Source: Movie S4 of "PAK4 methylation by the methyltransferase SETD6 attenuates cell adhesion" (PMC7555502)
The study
The authors use human breast adenocarcinoma MDA-MB-231 cells to ask whether methylation of PAK4 by SETD6 affects cell adhesion, migration and invasion. They compare cells stably expressing an empty plasmid, Flag-PAK4 wild-type, or Flag-PAK4 K473R (lysine 473, a candidate methylation site, changed to arginine).

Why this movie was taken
It belongs to the single-cell migration assay. Sparsely plated cells were serum starved overnight, then given complete medium with Hoechst and imaged every 5 min for 4 h with an automated microscope (20x objective). The frames are a single greyscale brightfield panel; no Hoechst colour channel is evident. The thin multicoloured line is a TrackMate (Fiji) track of one cell, drawn in full from the first frame; its colour key is not given. There is no printed clock, scale bar or label. Which of the three cell lines is shown is not stated and is unsure.

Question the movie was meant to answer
How do the tracked cell's position and shape change over the recording, and how far and how directly does it travel?

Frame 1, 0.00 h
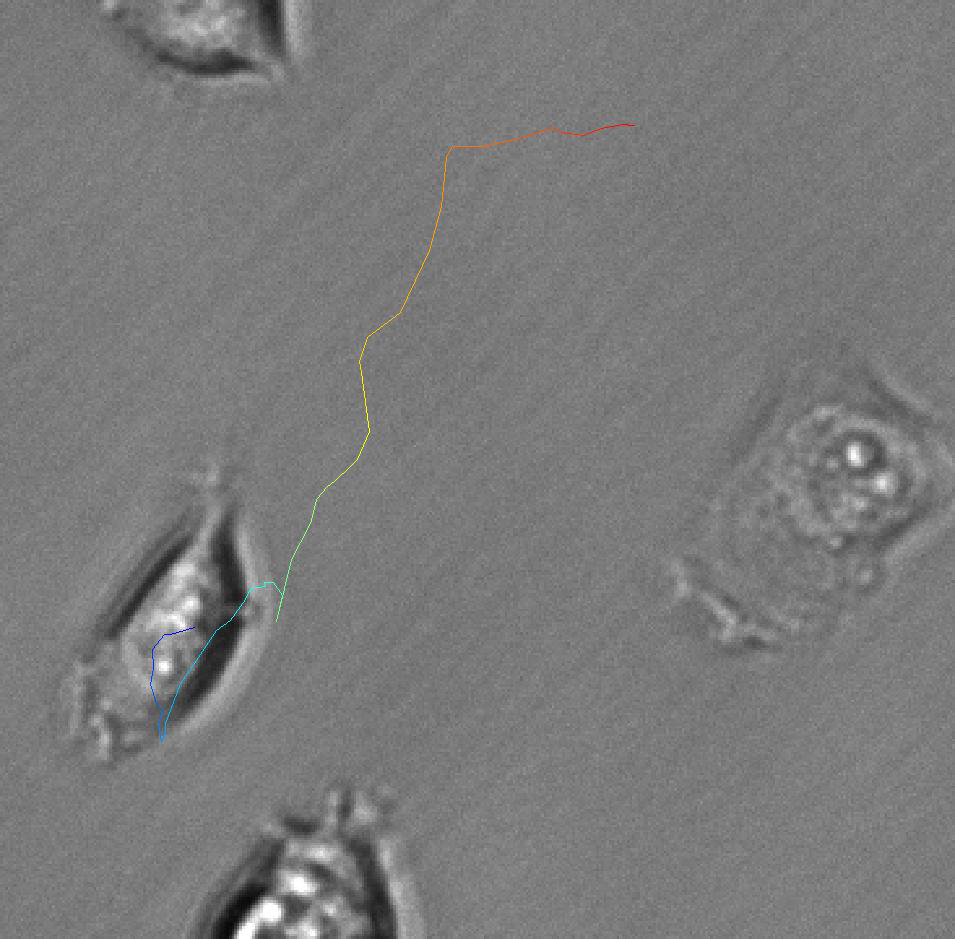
MDA-MB-231 breast cancer cells crawl singly, with little cell-cell adhesion. In such cells, actin polymerisation pushes out a leading lamellipodium, new integrin adhesions anchor it, and myosin II contraction pulls the body and nucleus forward while old adhesions release at the rear. PAK4, a Cdc42 effector, is known to act on this cycle through LIMK1-cofilin control of actin and through adhesion turnover. The experiment asks whether methylation by SETD6, possibly at lysine 473, changes that control. Serum returned after overnight starvation should stimulate motility, but this movie cannot be assigned to a PAK4 line.

The tracked cell is already polarised: a spindle-shaped body, thick enough to refract strongly along its flanks, runs from a broad, ruffled lower-left margin to a narrow tip at the opposite end. The ruffles suggest active protrusion, and the tapered end is probably a trailing, still attached tail, though one frame cannot prove direction. The neighbour to the right is far flatter, its nucleus and nucleoli visible and one margin ruffled, so spreading varies between cells.

The track end over the cell is presumably its start. If so, the cell will first follow its ruffled front, then reverse and travel well beyond its present tail.

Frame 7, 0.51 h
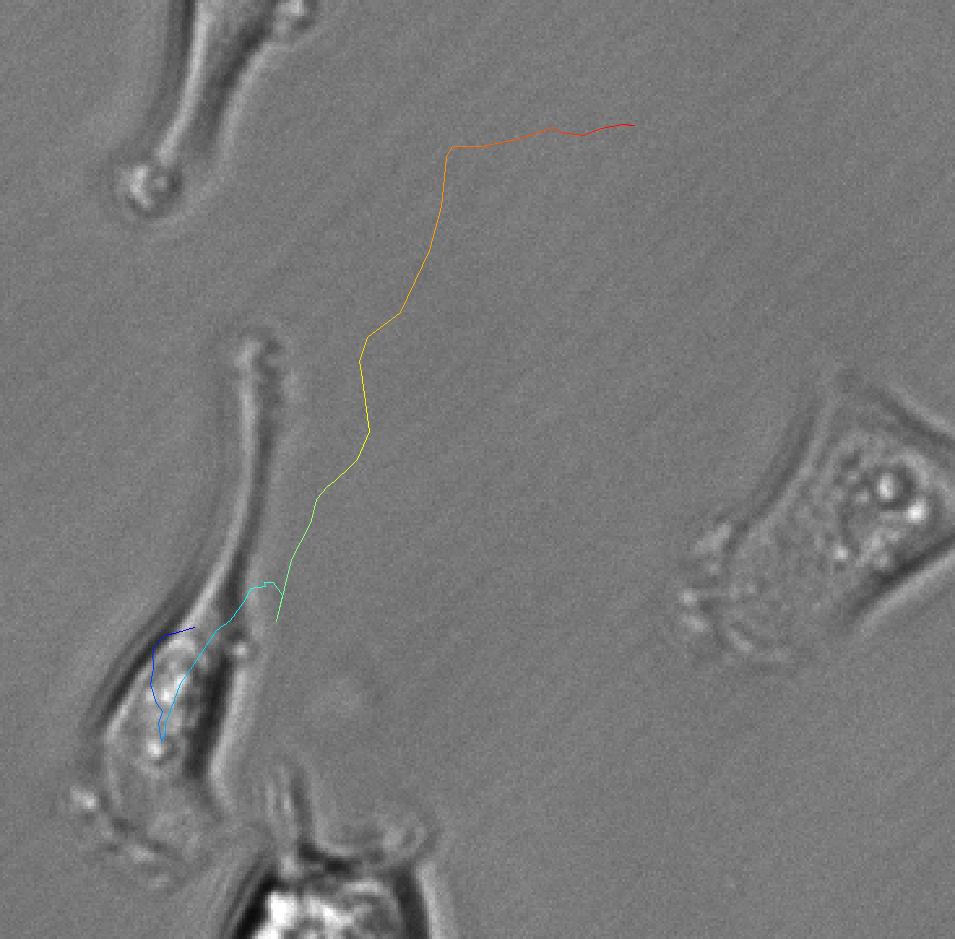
The tracked cell is pulled between two protrusive ends, so my earlier guess that its tapered end was a passive tail was wrong. That end shot outward within the first 10 minutes, carrying a ruffled tip by a little under half the original body length, then stalled. Local actin assembly, probably driven by Rac or Cdc42, best explains this; a retraction fibre would be left behind rather than advance into free space.

The opposite, broader lamella kept ruffling and advanced more steadily, and the body followed it: the bright structures in the nuclear region moved that way by about a quarter of the cell's starting length. The shaft behind stretched and thinned while its tip held position, so the tip is probably anchored by adhesions that resist contraction.

The body now lies near the track's turning point, supporting my reading of its start. The advancing lamella has almost met the ruffling cell ahead; contact repulsion could contribute to a reversal, but that is untested. The flat neighbour also raised a ruffling upper lobe, which then quietened, so competing fronts are not unique to this cell.

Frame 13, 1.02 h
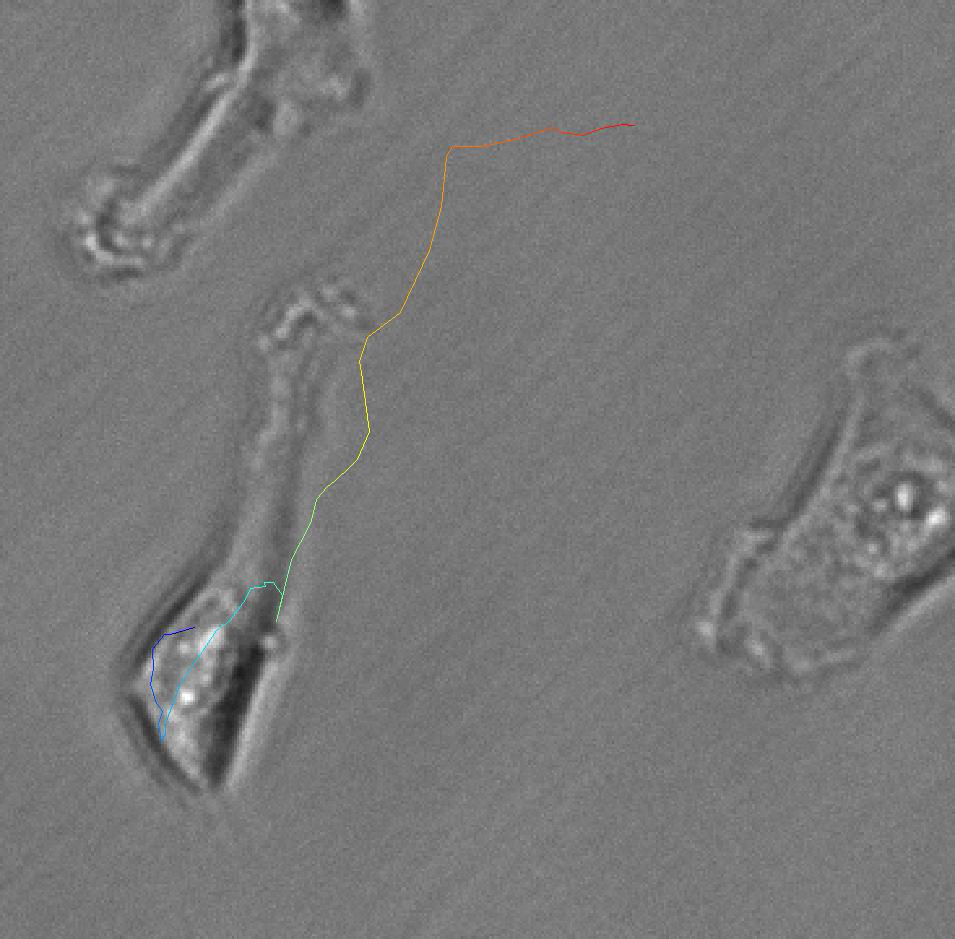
The tracked cell reverses polarity: its former front becomes the rear, and the thin opposite process becomes the new front. The lower lamella loses activity first. By 0.68 h its ruffles are mostly at two corners, and by 0.77–0.85 h its edge is smooth and concave between them, as expected when actin assembly stops while contraction continues against corner adhesions. One corner then gives way, and the lamella collapses to a point by 0.94 h, probably through RhoA–myosin II contraction and adhesion release.

The opposite tip begins widening around 0.85 h, and its shaft flattens and broadens; by 1.02 h it carries a broad ruffled lamella. This tip edged outward by about a sixth of the starting cell length while the other end withdrew, supporting firm anchorage there. The body moves with little delay: its bright structures turn around near 0.7 h and by 1.02 h have regained about two-thirds of the ground they had covered toward the lower end, mostly as the lamella collapsed. Loss of the old front therefore seems to free the body about as soon as the new front opens.

The cell below withdrew from view before this collapse, without clear contact; repulsion remains possible, but spontaneous competition between the two fronts explains the sequence as well.

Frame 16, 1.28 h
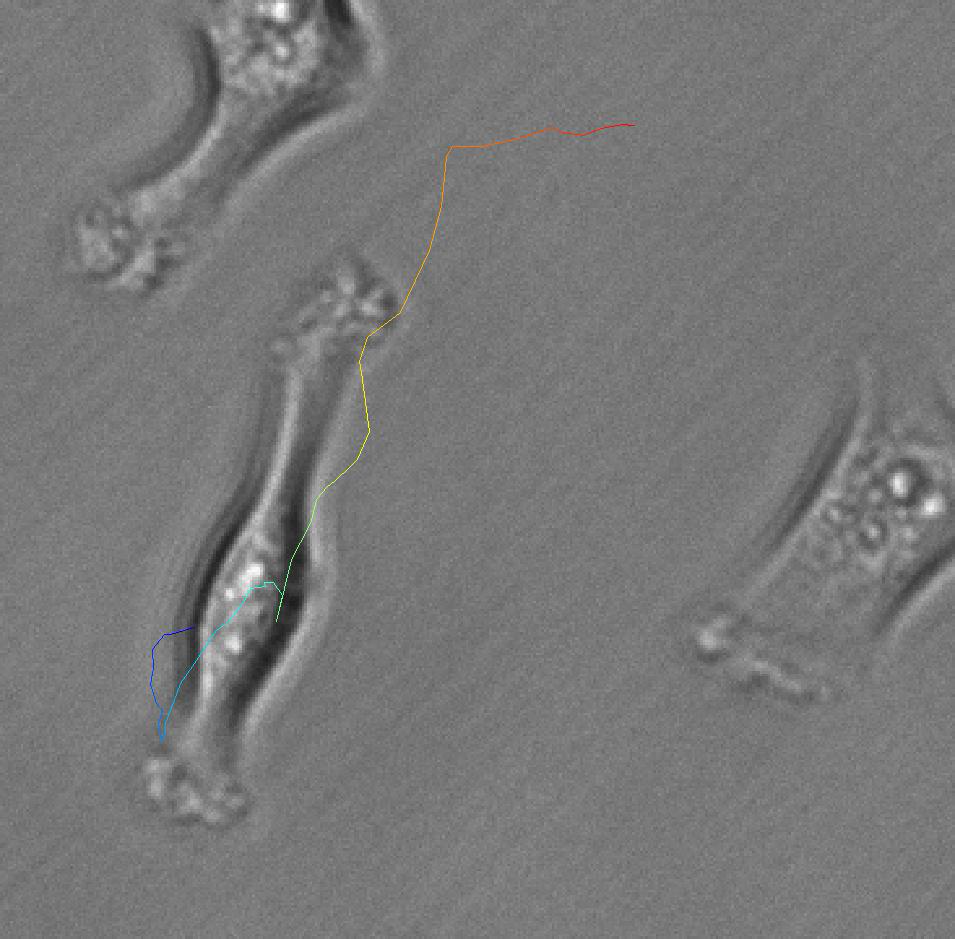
The tracked cell finishes pulling in its old front, then starts a new protrusion at the same end, so it is again two-ended and that end's spell as a rear was brief. By 1.11 h its last pointed attachment has let go and the body has rounded into a smooth teardrop, as expected when cortical actomyosin tension is no longer opposed by adhesion. By 1.19 h the end has narrowed with a faint flat edge beyond it, and by 1.28 h it has pushed out a neck with a ruffled lamella, reaching slightly beyond its position at 1.02 h. Rac-driven actin assembly has probably restarted there once contraction eased.

The opposite front keeps ruffling and advances only modestly, while the bright intracellular structures shift toward it, fastest as the old front lets go and more slowly once the new protrusion has formed. Its shaft thickens, so the body is still drawn that way, now against a renewed pull from behind.

The upper neighbour's nuclear region has also moved toward its nearly stationary ruffled tip: protrusion first, body second.

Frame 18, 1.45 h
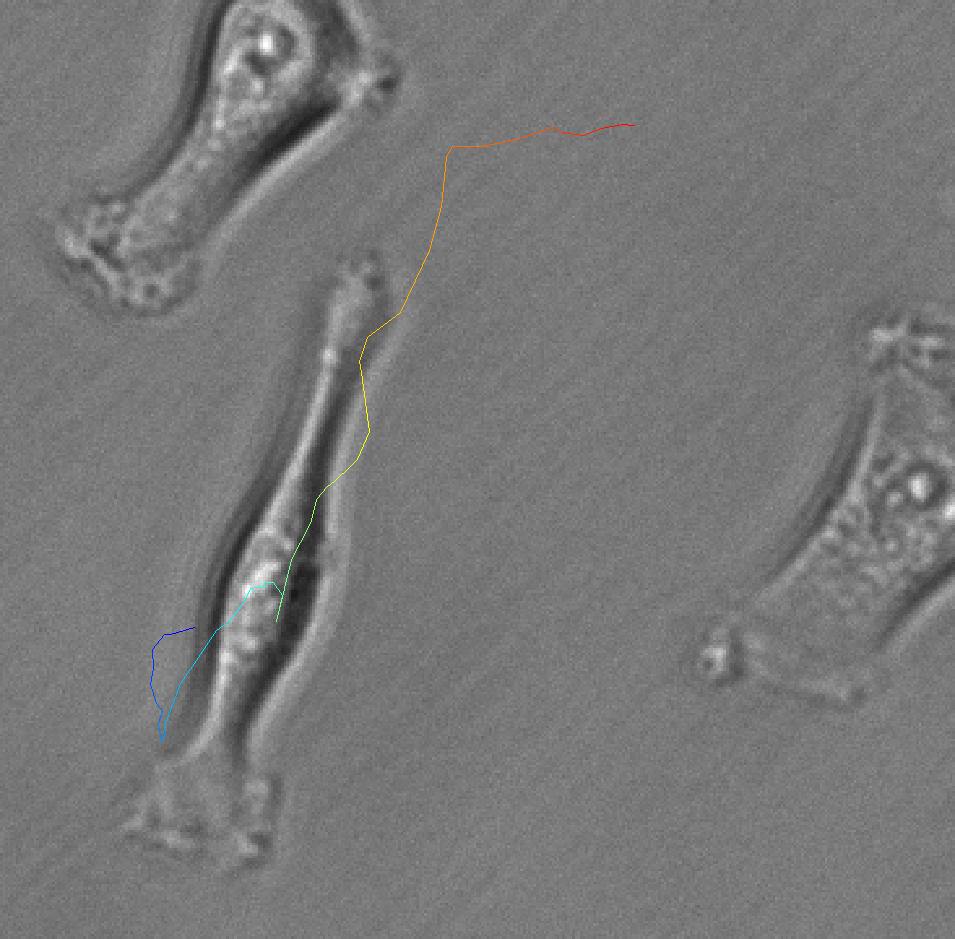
The tracked cell is in a tug-of-war between its two fronts, and the balance tips for now toward the restarted lower one. That lamella pushes out and fans wider mostly by 1.36 h, then slows, with ruffles concentrated at its two corners. The opposite lamella meanwhile loses width and most of its ruffling, but its narrow tip holds its ground, so it has probably lost actin assembly and side adhesions while keeping its main anchorage. The fronts may be competing for a limited supply of active Rac or membrane, though independent fluctuations could look the same.

The nuclear region hardly advances along the cell's axis and drifts slightly sideways, while the shaft straightens and slims, as expected if both ends pull against each other. This stall fits the track bunching and flattening just before its kink.

The upper neighbour's nucleus continues toward its spreading lamella, as a small ruffled protrusion appears at another corner. The right neighbour's lower margin quietens between its corners while ruffles appear at its upper end, so activity shifts between fronts there too.

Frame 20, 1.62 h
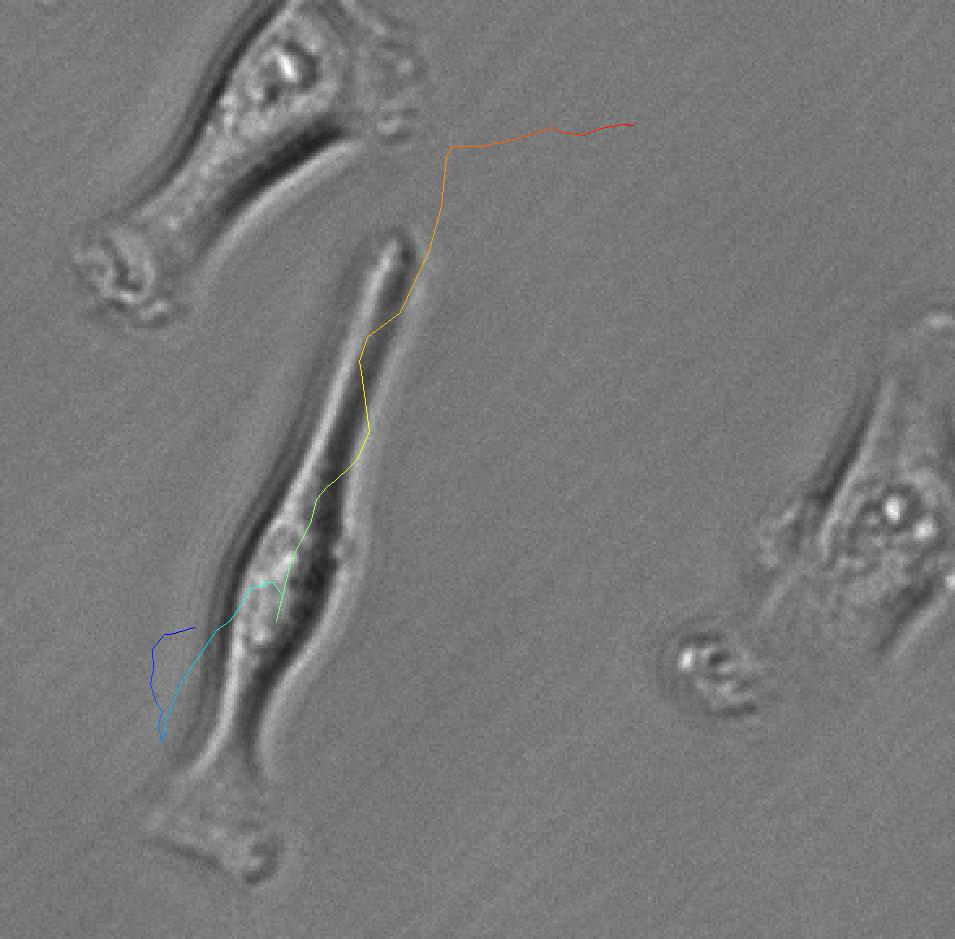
The tracked cell's tug-of-war tips back slightly toward its upper end. The nuclear region creeps that way, by only about a twentieth of the starting cell length in ten minutes, while the lower lamella stays attached, so the neck behind it lengthens and the whole cell draws out into a straighter spindle about twice its starting length.

The upper tip advances modestly, mostly by 1.53 h, and then loses its ruffles and becomes a smooth, narrow process. The body is therefore moving toward an end with little visible actin protrusion, which suggests that adhesion and myosin tension, rather than ruffling, decide the balance here. The lower lamella still ruffles at 1.53 h, but by 1.62 h its edge is smooth between the corners, with activity left mainly at one. The same pattern preceded its earlier collapse, though release has not begun.

The neighbours shift fronts too. The upper cell's small corner protrusion spreads into a broad lamella while its older front shrinks. The right cell loses most of its lower margin, keeping one ruffling corner, and ruffles anew on its side.

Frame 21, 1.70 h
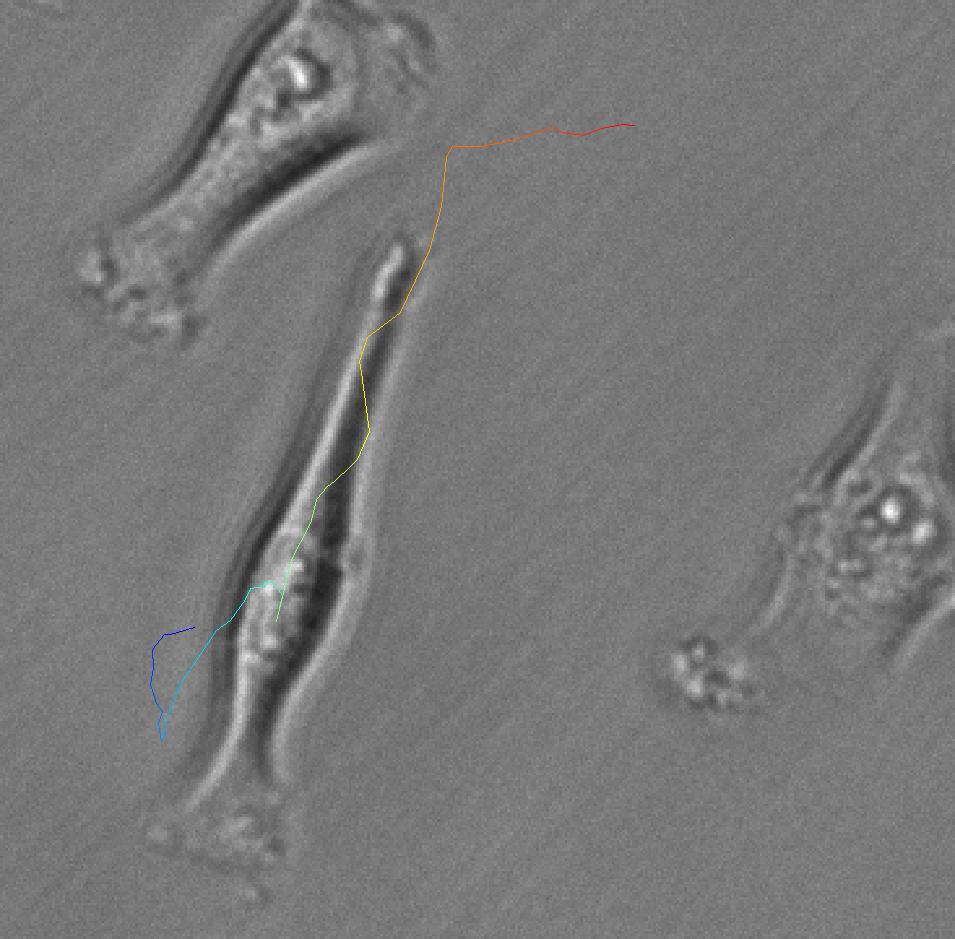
The tracked cell's tug-of-war is close to balanced over these five minutes. Both ends hold, and the nuclear region stays almost in place, perhaps slipping slightly back toward the lower lamella, so the upward creep I described has not continued. The lower lamella has not collapsed as its smooth edge had hinted. Instead it looks flatter and irregular, with weak ruffling spread across it and a small, faint projection beyond its edge. Actin assembly there has probably resumed weakly, although the projection could also be membrane left at an adhesion as the edge pulls in.

The upper tip does not advance but becomes thicker and slightly beaded. Cytoplasm or membrane may be collecting at an anchored end, with no lamella forming yet.

The upper neighbour's lamella farther from its nucleus widens as one curled ruffle gives way to several along its edge, while ruffling in its opposite lamella shifts to one corner. The right neighbour's side ruffles subside, yet its lower corner stays active, so protrusion remains local and short-lived.

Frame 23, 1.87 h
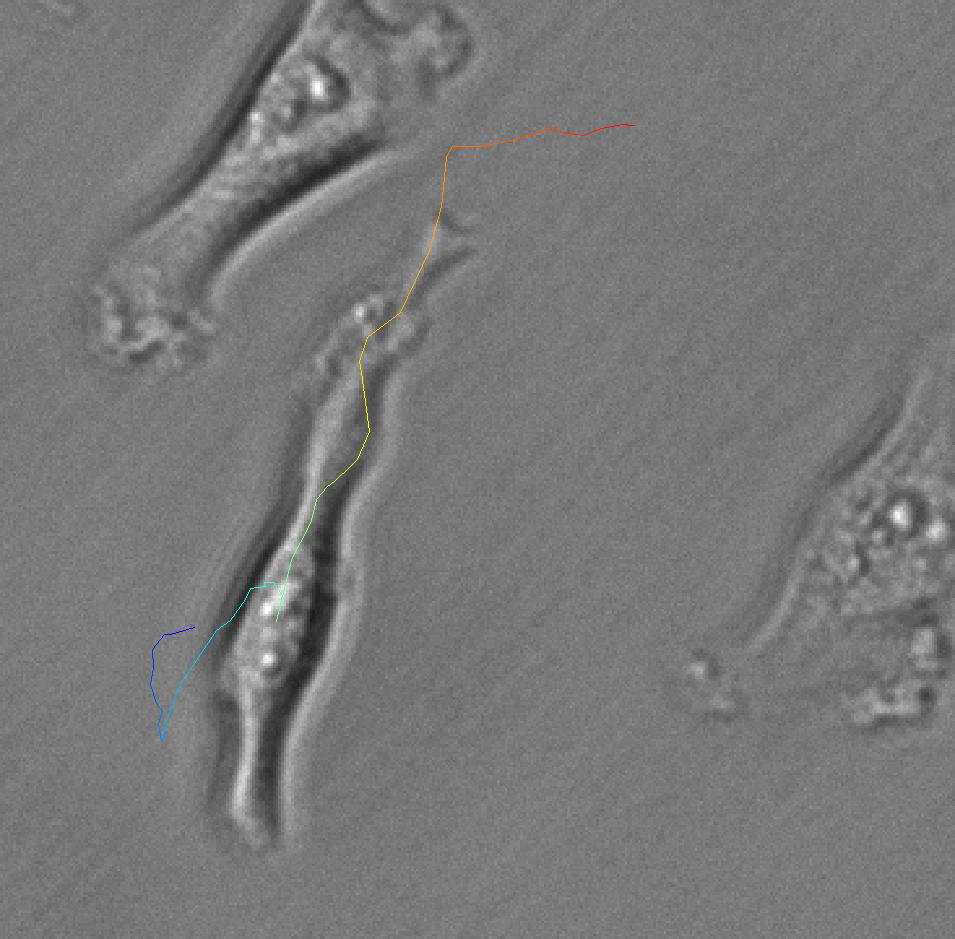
The tracked cell's body slips back toward its lower end even as its upper front rebuilds. The bright structures and a small bump on the cell's flank both move back by 1.79 h, by less than a tenth of the starting cell length, then hold at 1.87 h; this slip makes the short backward spur in the track. The lower end probably contracted while still attached, drawing the body toward it. Its lamella is already smooth-edged at 1.79 h and shrinks to a narrow stub by 1.87 h, so the weak restart I inferred did not last and its actin assembly has probably stopped.

By 1.79 h the upper process has lengthened, with a small ruffle at its tip, and separate ruffles have appeared along one flank of the shaft. By 1.87 h the tip has flattened into a fork with a concave edge, and ruffles sit on both sides of the process just behind it. This could be an actin wave travelling toward the tip or a new Rac-driven site; images five minutes apart cannot separate them. Protrusion and body movement point opposite ways here, so the new front does not yet pull the body.

The right neighbour's old corner shrinks as a broad ruffled lamella opens along its lower margin. The upper cell extends its lamella nearer the nucleus.

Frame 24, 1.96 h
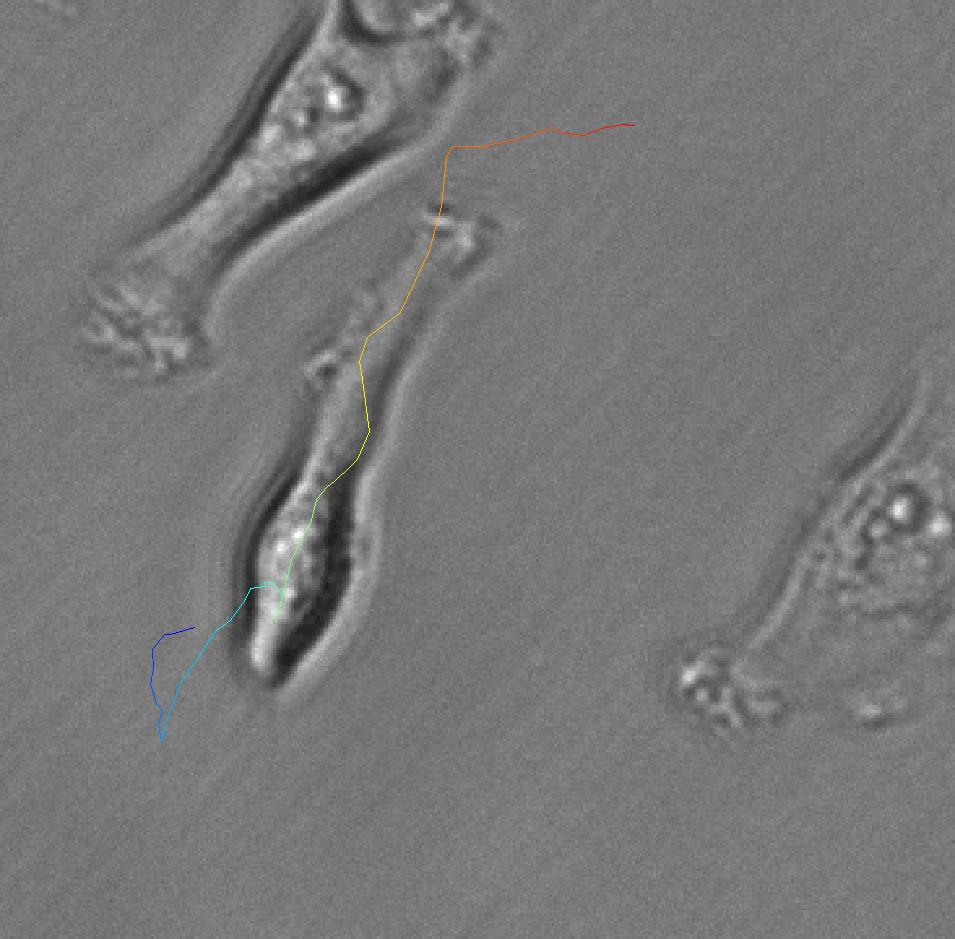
The tracked cell's lower end lets go and the body springs toward the upper front. In five minutes the lower stub and neck are drawn completely into the body, shortening the cell by about a fifth. The nuclear region, followed by its bright structures, advances by about a fifth of the starting cell length, less than half as far as the rear. The last adhesions there probably failed under myosin tension, so the stretched neck recoiled. The smooth, thick, strongly refracting rear fits a contracted, poorly attached end.

The upper end hardly advances, but its concave fork fills into a small ruffled lamella. Ruffles fade from one flank of the shaft and persist on the other as the process flattens. Actin assembly has probably resumed at the tip, where firm adhesion lets contraction pull the body forward. The move more than undoes the body's recent backward slip and follows the track out of its kink, although this rear has restarted before.

The right neighbour loses most of its new lower lamella while its old corner enlarges and ruffles, another reversal between competing fronts.

